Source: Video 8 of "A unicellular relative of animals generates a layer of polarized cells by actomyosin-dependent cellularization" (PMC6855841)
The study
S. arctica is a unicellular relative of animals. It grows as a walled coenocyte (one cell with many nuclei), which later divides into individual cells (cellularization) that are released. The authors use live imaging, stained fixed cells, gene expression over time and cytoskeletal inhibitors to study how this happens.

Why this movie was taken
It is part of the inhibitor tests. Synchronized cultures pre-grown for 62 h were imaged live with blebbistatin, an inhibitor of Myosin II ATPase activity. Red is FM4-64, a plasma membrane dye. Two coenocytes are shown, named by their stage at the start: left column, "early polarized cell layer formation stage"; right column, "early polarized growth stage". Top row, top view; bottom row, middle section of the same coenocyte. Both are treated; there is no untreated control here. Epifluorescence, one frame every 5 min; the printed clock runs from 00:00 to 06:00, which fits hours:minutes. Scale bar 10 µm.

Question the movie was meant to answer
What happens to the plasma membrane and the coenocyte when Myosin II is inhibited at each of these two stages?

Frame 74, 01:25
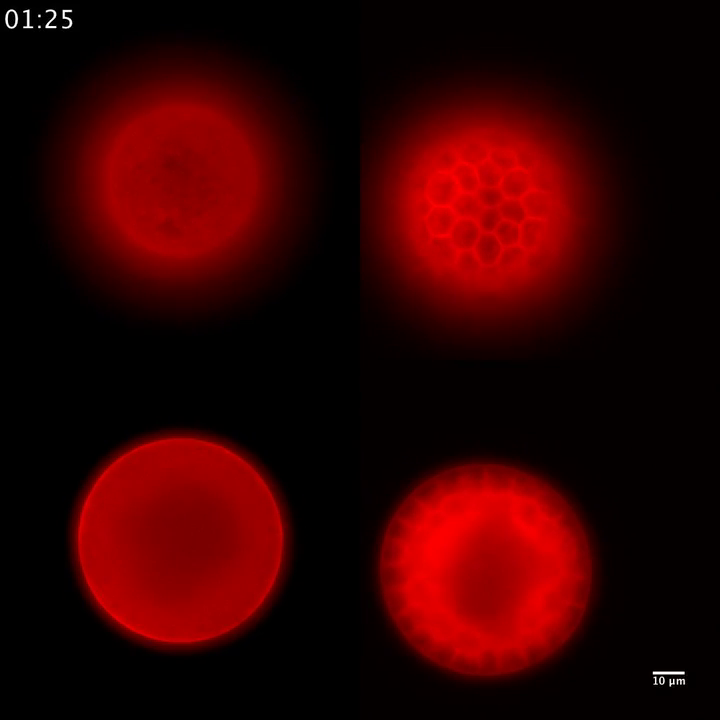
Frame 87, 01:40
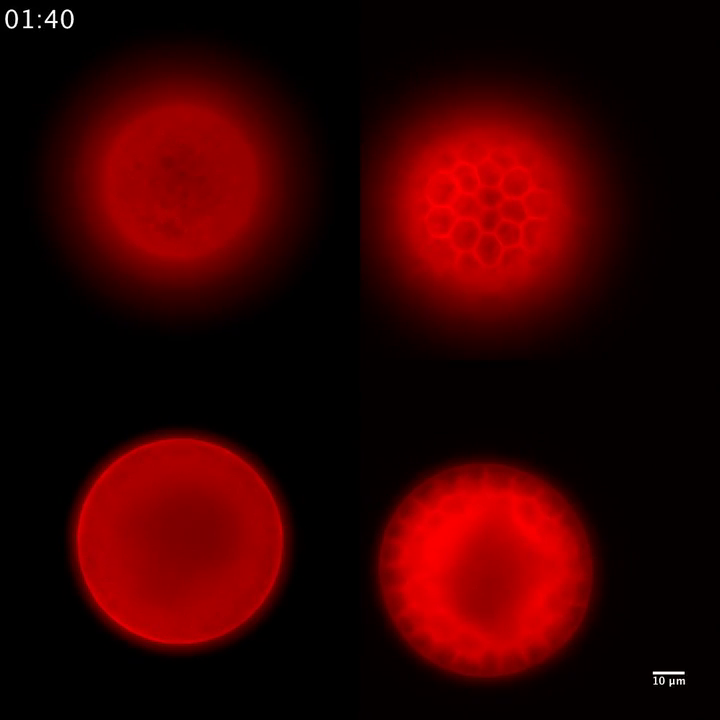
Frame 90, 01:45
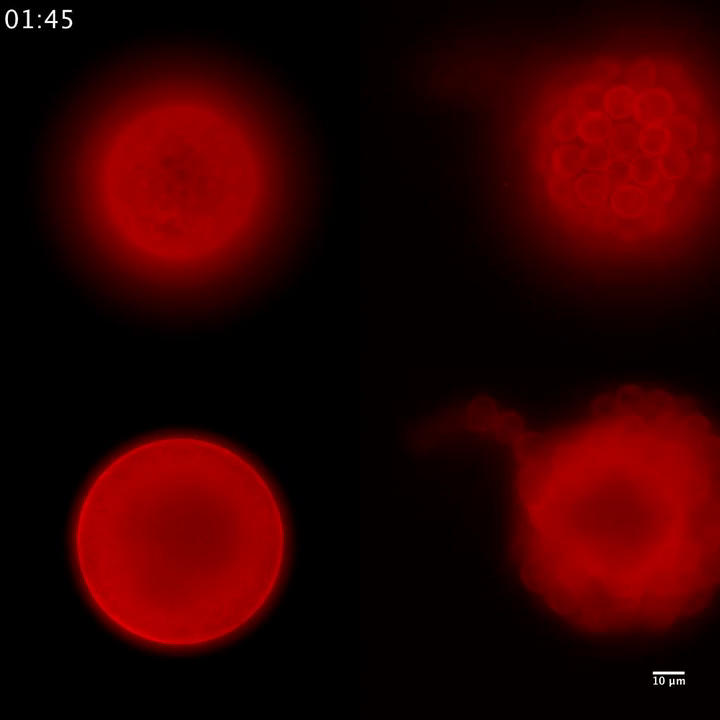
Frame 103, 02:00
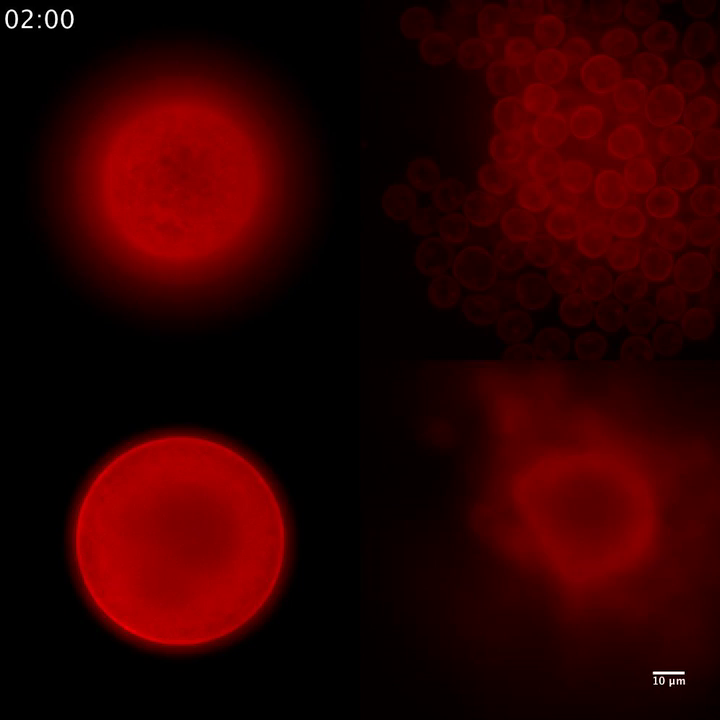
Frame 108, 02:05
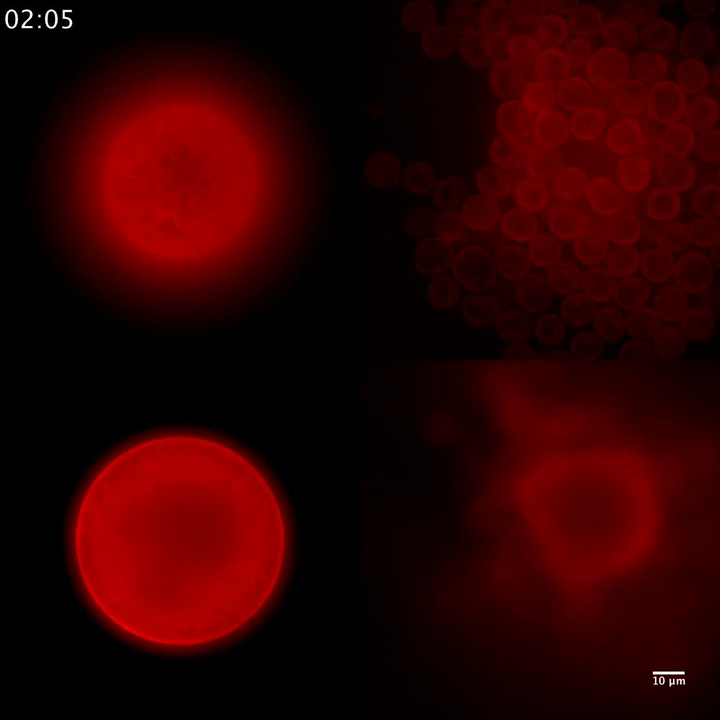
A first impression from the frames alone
Release has two steps: the cell mass leaves together, stays cohesive for about 5 minutes, then scatters. Seen: between 01:40 and 01:45 the mass moves about 45 µm and widens, yet stays one knobbly ball with a short string of cells trailing from one side. It is almost unchanged at 01:50 and is scattered by 02:00. Inference: escape from the wall and loss of cohesion may be separate events. The displacement and trailing string suggest expulsion through a local opening rather than wall dissolution all round. The pause suggests that weak adhesion, a matrix or an inner envelope briefly holds the cells after the wall fails. Gravity settling of an unstable pile could also give the delay.

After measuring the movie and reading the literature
Newborn cells leave as a ball, then scatter
In one myosin-inhibited coenocyte of a single-celled relative of animals, the newborn cells came out as one lumpy ball that fell apart 5 to 15 minutes later; a formin-inhibited coenocyte did much the same, but whether this is normal is untested.

Sphaeroforma arctica grows as a walled cell with many nuclei, divides internally, then frees walled newborn cells. The first reader proposed that one blebbistatin-treated coenocyte releases them in two steps.

What could not be tested comes first. No movie here shows wall, exit and break-up together at minute sampling in an untreated cell, and nothing tests adhesion. Cause and normality are therefore open.

The sequence itself is real, in one coenocyte and four distinct images. It is intact at 01:40, a knobbly ball displaced by at least 47 um at 01:45, still a ball at 01:50, and scattered at 01:55, one time point earlier than the reader noted. The ball lasted between 5 and 15 minutes. It loosened meanwhile, its measured area rising 11%, so 'pause' is too strong.

Across the main movie and five others, 9 releases were followed image by image, and 3 show ball then scatter. Beside this one, a SMIFH2 coenocyte is a ball at 22:00 and 22:30, next to curled wall-like sheets, and scattered at 23:00. An untreated coenocyte is a ball at 09:45 and scattered at 10:00, but it expands in place and may still have been enclosed, so it does not show exit. A small MBC coenocyte becomes a ball at 14:40 and the movie ends at 15:00. The other five do not count: one shows a torn sheet with cells spilling and no lone ball, one is mixed, and three are crowded or out of field. Exit plus later scatter thus stands at 2 of 9, both in inhibitor, and 0 of 5 untreated or DMSO.

What holds the ball is unknown. Here a large central body remains, about 44 um at 06:00; the paper attributes a central cell to incomplete growth, and it may hold the small cells. Settling probably contributes, as the 'top view' fills with focused cells while the mid plane blurs. Balls spanning 20-30 minutes under MBC and SMIFH2 fit settling alone poorly. Expulsion through a pore is not shown: no wall is visible and the string does not lead back into the old outline.

The paper prints the ball at 105 min and the core at 125 min, and draws a left-behind open wall, without timing the steps in the passages read. The nearest later paper (PMC8963540) describes mutants that stay clumped by incomplete separation, and an ancestor that releases detached cells at 30-min sampling. What is left is a time bound on one ball and a sequence in a second inhibitor: a modest lead.

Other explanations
1) Small cells cling to the drug-made central cell: about 50% as a contributor in this movie. A body of about 44 um remains after scatter. Against as a general cause: no such body is evident in the SMIFH2 event after scatter, one event by eye. In untreated cell 3 a dark pile hides the lower field, so a core cannot be excluded there. 
2) Loose pile that simply settles, no adhesion: about 30%. For: cells come into focus in the 'top view' as the mid plane blurs, on an inverted microscope. Against: the SMIFH2 ball spans two images 30 min apart and the small MBC ball three images, 14:40-15:00, both inhibitor-treated. 
3) Matrix or inner envelope: about 15%; no stain, untested. 
4) Even wall dissolution: about 10%; the sheets in two events (Video 2 cell 2, Video 6 SMIFH2) speak against it there; untested in Video 8. 
5) Stage jump mimicking exit: under 5%, since form changes too; no fixed landmark in the panel. 
Expulsion through a local pore: untested in Video 8. The wall is not visible and the string lies above the old outline instead of leading into it.

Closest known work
Nearest: PMC8963540 (opened in part). Evolved S. arctica clump mutants stay joined at release by incomplete separation; cells detaching at release and over the next 3 h were counted (50 coenocytes per strain); sister species also clump. Clumps were not held by ionic or protein-dependent interactions. The ancestor is described as releasing detached cells, at 30-min sampling, which speaks against a long ball stage in the wild type but cannot see one of 5-15 min. Left as new: only the 5-15 min bound on one ball in blebbistatin and the 30-min-sampled SMIFH2 sequence. 
PMC6855841 (source, passages and figures): pictures this ball and the core, and draws the open wall; does not time the steps in what was read. 
PMC13710129 (passages): cells detach rapidly at flip, then prepare for release. 
PMC6855799 (opened): no match for release, detach or wall.

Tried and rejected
Splice or repeated frames: repeats are playback, left column continuous. 
Wall ghost: the sampled part of the old footprint falls to background at 01:45 (4.0 against 3.8), so nothing shows there; FM4-64 is no wall stain. 
Trailing string as a track to a pore: it lies above the old outline. 
MBC outline: solidity was already 0.83-0.91 before release and 0.87 at 14:40, so it does not mark the ball; the step is about 22 px, about 9 um at 23 px per 10 um, much less than in Video 8. 
SMIFH2 segmentation merged with neighbours before exit, so no displacement is given; after exit a dark object of 2994 then 2661 px is found at 22:00 and 22:30 and none of that size later. 
My earlier claims that the sequence is shown outside inhibitors, and that untreated cell 3 lacks a core, were withdrawn. 
The proposed calcium or protein-adhesion test is weakened by PMC8963540.

